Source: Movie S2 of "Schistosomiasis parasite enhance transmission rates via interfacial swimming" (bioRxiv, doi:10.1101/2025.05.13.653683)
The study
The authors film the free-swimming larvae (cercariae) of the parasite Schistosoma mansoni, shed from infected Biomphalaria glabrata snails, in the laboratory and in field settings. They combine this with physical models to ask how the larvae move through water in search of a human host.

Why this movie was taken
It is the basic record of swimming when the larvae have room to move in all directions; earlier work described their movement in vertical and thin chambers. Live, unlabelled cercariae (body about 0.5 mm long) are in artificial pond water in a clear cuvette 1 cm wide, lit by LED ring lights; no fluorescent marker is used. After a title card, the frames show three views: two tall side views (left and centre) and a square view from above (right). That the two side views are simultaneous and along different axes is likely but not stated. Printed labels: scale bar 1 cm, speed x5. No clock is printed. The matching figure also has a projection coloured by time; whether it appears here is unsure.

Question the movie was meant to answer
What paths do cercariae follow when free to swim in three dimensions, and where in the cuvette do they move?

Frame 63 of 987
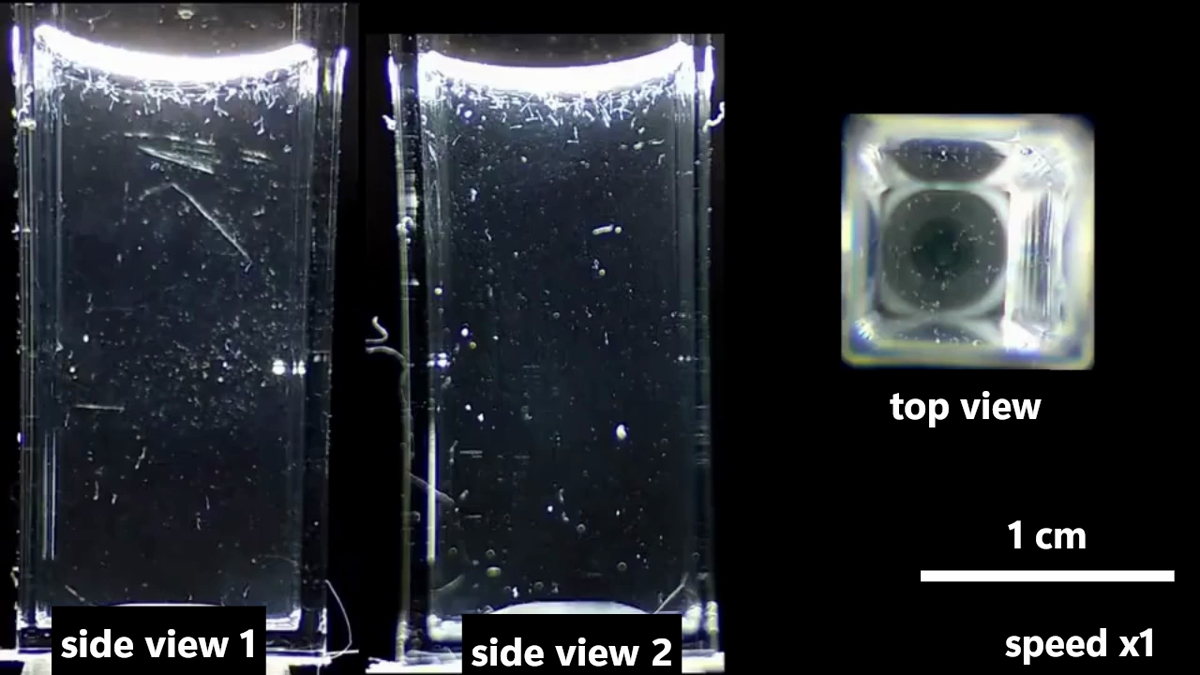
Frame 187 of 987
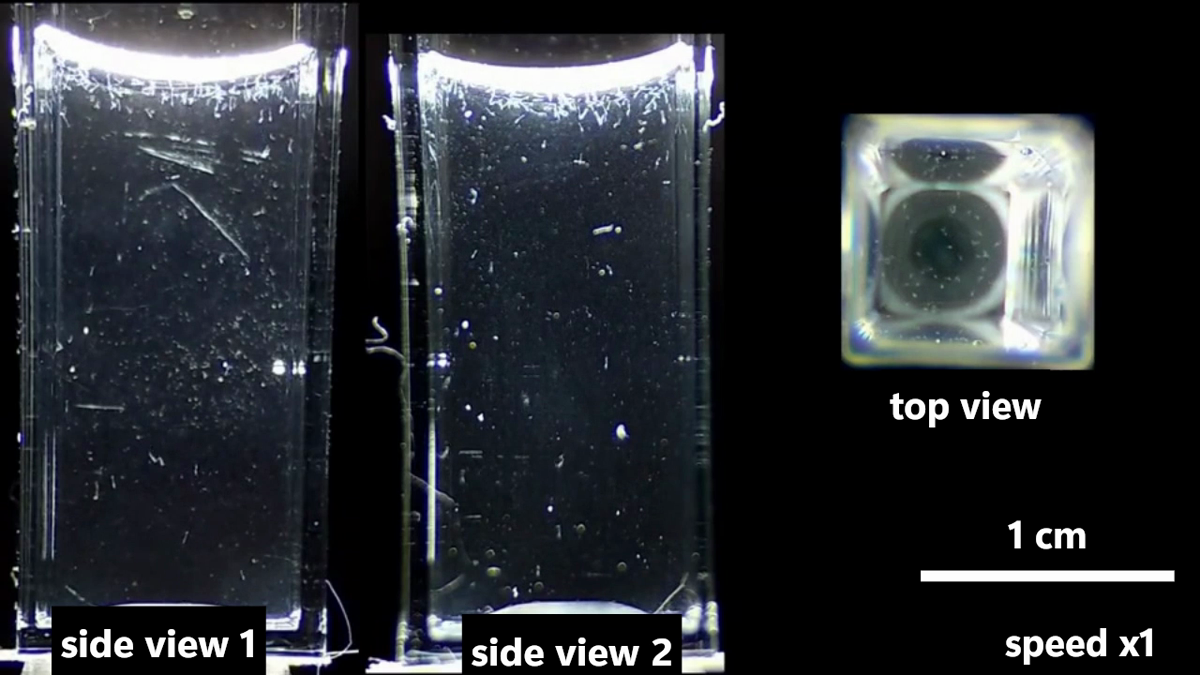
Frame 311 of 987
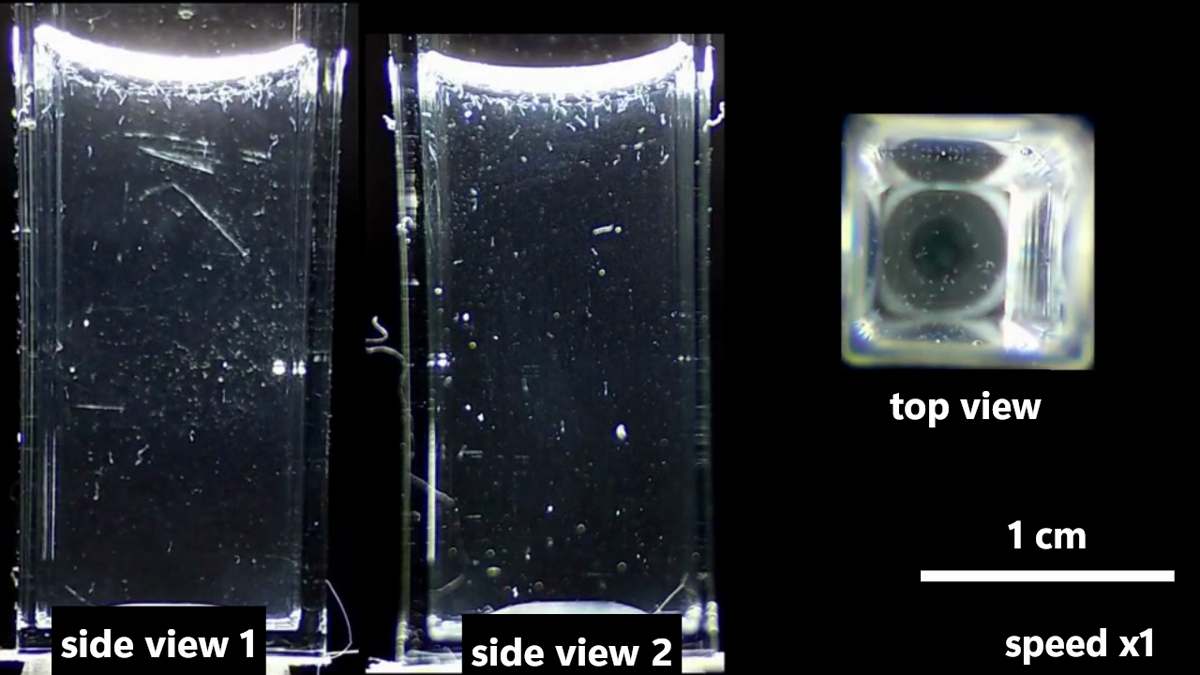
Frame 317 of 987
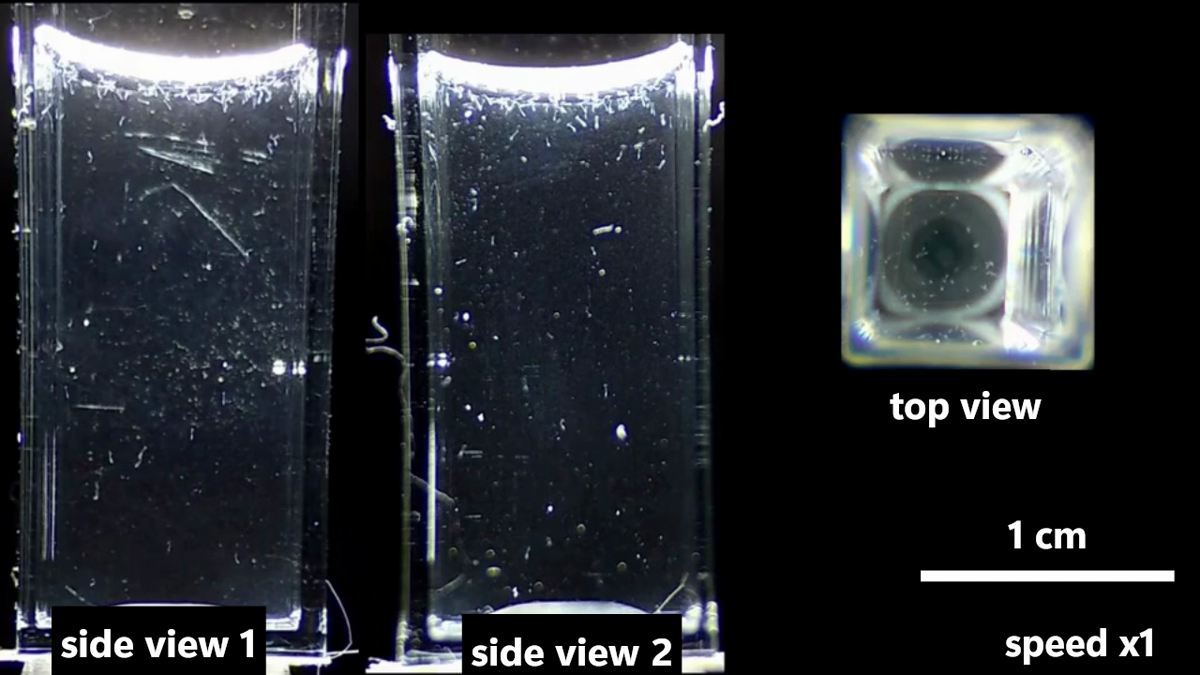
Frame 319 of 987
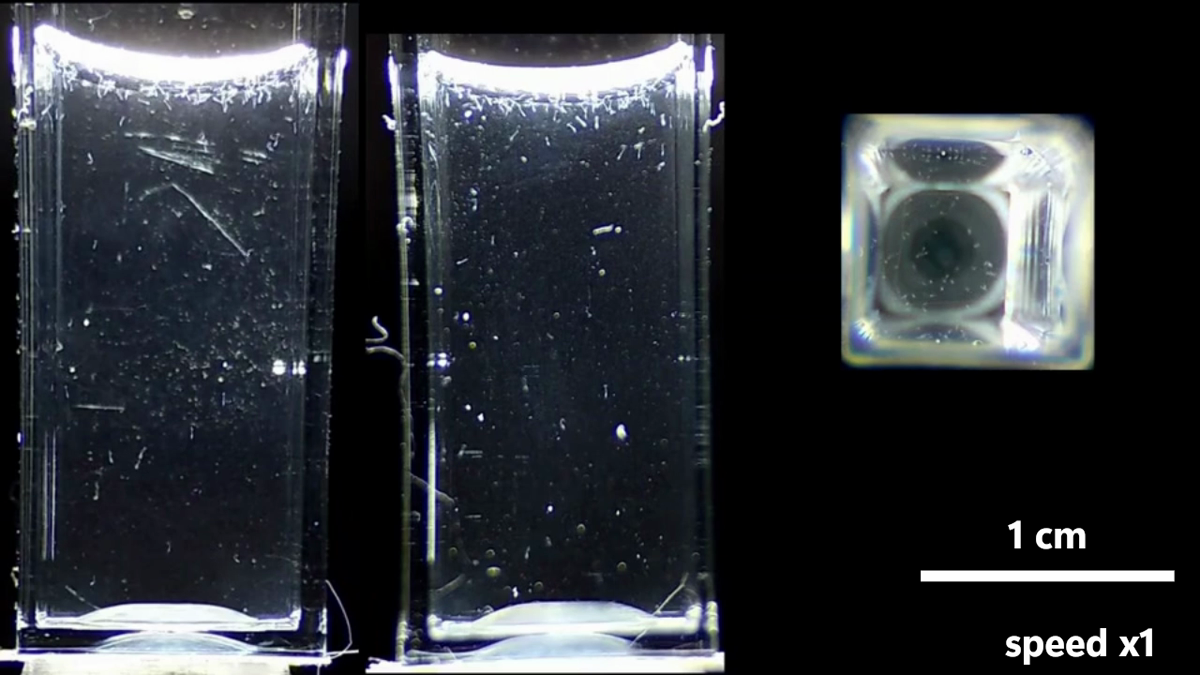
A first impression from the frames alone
Larvae in apparent contact make little headway, and separation is followed by renewed swimming. Seen: an L- then T-shaped outline, each arm about one larva long, sinks slowly, and a larva from the same place later turns and begins to rise. A kinked outline about two larvae long bends in place (311-317). A large bent body hovers at mid-depth, then resolves into two larvae that climb. Inference: touching or entangled larvae may cancel each other's thrust, or contact may inhibit the beat. Either would be a density-dependent cost in a crowded surface layer and a possible route out of it. Overlap along the line of sight could mimic contact.

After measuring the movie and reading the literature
Two parasite larvae stay linked, then swim off
In one movie, one pair of swimming schistosome larvae stayed joined for about 37 seconds with little progress, and both swam quickly upward once they came apart, though whether the join itself held them back is untested.

What cannot be tested comes first: the movie holds one long-lived pair, filmed only after it had formed, so whether linking causes slow swimming stays open.

The first reader suspected that touching cercariae make little headway and swim again once apart, and feared overlap along the line of sight. The two side views remove that fear. The three reported cases are really two groups, and both are true clusters in 3D. The mid-depth object keeps the same height in both views at 388 time points (r = 0.999), is about two larvae long and twice as bright as a single, and at frames 847-851 divides in both views into two larva-sized swimmers. It is already linked at the start, so the link lasts at least about 37 s if the movie runs at 30 fps, one camera's rate. The kinked outline at 311-317 is most likely this pair from the other side.

For 21 s the pair moved only 0.93 mm. It then climbed, still linked, at 0.3-0.4 mm/s, stalled in open water for about 7.7 s at 0.08 mm/s, came apart, and both larvae rose at 0.84-1.05 mm/s, near or somewhat above the published 0.7 mm/s.

Several measurements argue against a simple contact cost. During the 21 s the pair lay within half a millimetre of the side wall, once with its end close to the wall line, and in pauses it neither bent nor sank, so the wall or upward flow may have held it. Drifting singles are as slow. Swimming hard may have broken the link and not followed from its breaking. In the second group, the L/T outline of probably three larvae, the one left behind sinks at 0.26 mm/s with and without its partner: ordinary passive sinking. A speed change at separation is therefore seen in 1 of 2 groups.

The brightness profile suggests a head-to-tail join, but at about 14 pixels per larva and from hand-picked frames of one pair. The appealing idea that the pair advances when straight and stalls when bent fails: only one of four straight spells climbed.

Three other movies showed no pair, but could hardly have done so. The paper plots the pair in Fig. 1C without remark; Fig. S5C has no such class. Attachment to a dish is described for this species; reversible linking between larvae was not found in the searches. What remains is a real single case. The deciding test is high-magnification filming of several pairs, away from walls, through linking and release.

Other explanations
(1) Line-of-sight overlap: rejected for the pair, under 3%; about 10% for the L/T cluster. (2) One bent larva, or body plus shed tail: about 3%; both products are larva-length, similarly bright and both swim. (3) Wall contact or a tether held the pair during 65-701: about 35% as the main cause of the 21 s without headway; it does not explain the open-water stall at 801-847. (4) State change: both larvae rested or swam weakly, then began to swim hard and broke the link: about 25%; order in time cannot be resolved at x5. (5) Background flow: singles drift up with median vy about -0.07 mm/s; this could offset part of the sinking but cannot produce 0.9 mm/s. (6) Ordinary passive sinking: the explanation of the L/T case (0.26 mm/s before and after). Causes in (3)-(5) may act together.

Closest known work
Nearest paper opened: PMC2632657 (keyword reading), which scores S. mansoni and S. rodhaini cercariae in small drops, with spinning without progress and states attached to the dish. Same: attachment and activity without progress are normal repertoire. Left as new: attachment between two free larvae in open water, its duration, and both swimming off on release. PMC9495596 (opened by keyword): the passages found had nothing on larva-to-larva attachment. PMC7616083 (abstract only): choanoflagellate colonies swim as the vector sum of individual thrusts; a physical analogy only. From memory, not tested: zygocercous or 'Rattenkoenig' cercariae joined by their tails, and clumping in dense laboratory suspensions. Searches of titles and abstracts found no open paper on reversible linking in schistosomes; older parasitology is poorly covered.

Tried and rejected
Net speed of the pair against singles in 100-frame windows: values overlap, so 'slower than singles' is not shown. Shape variability as an activity measure did not separate singles cleanly. Straight-versus-bent as the cause of climbing: only one of four straight spells climbed. Continuous beating throughout: wrong, there are pauses. L/T as evidence for a contact cost: sinking rate unchanged. Doublet search in movies 4 and 5: large defocused blobs or static features, with no positive control. The top view was not used, since the surface crowd hides deep larvae. Splices: difference spikes at 313 and 563 without a break in the pair's track, label removal at 319, title card to frame 61, x5 from about 767.

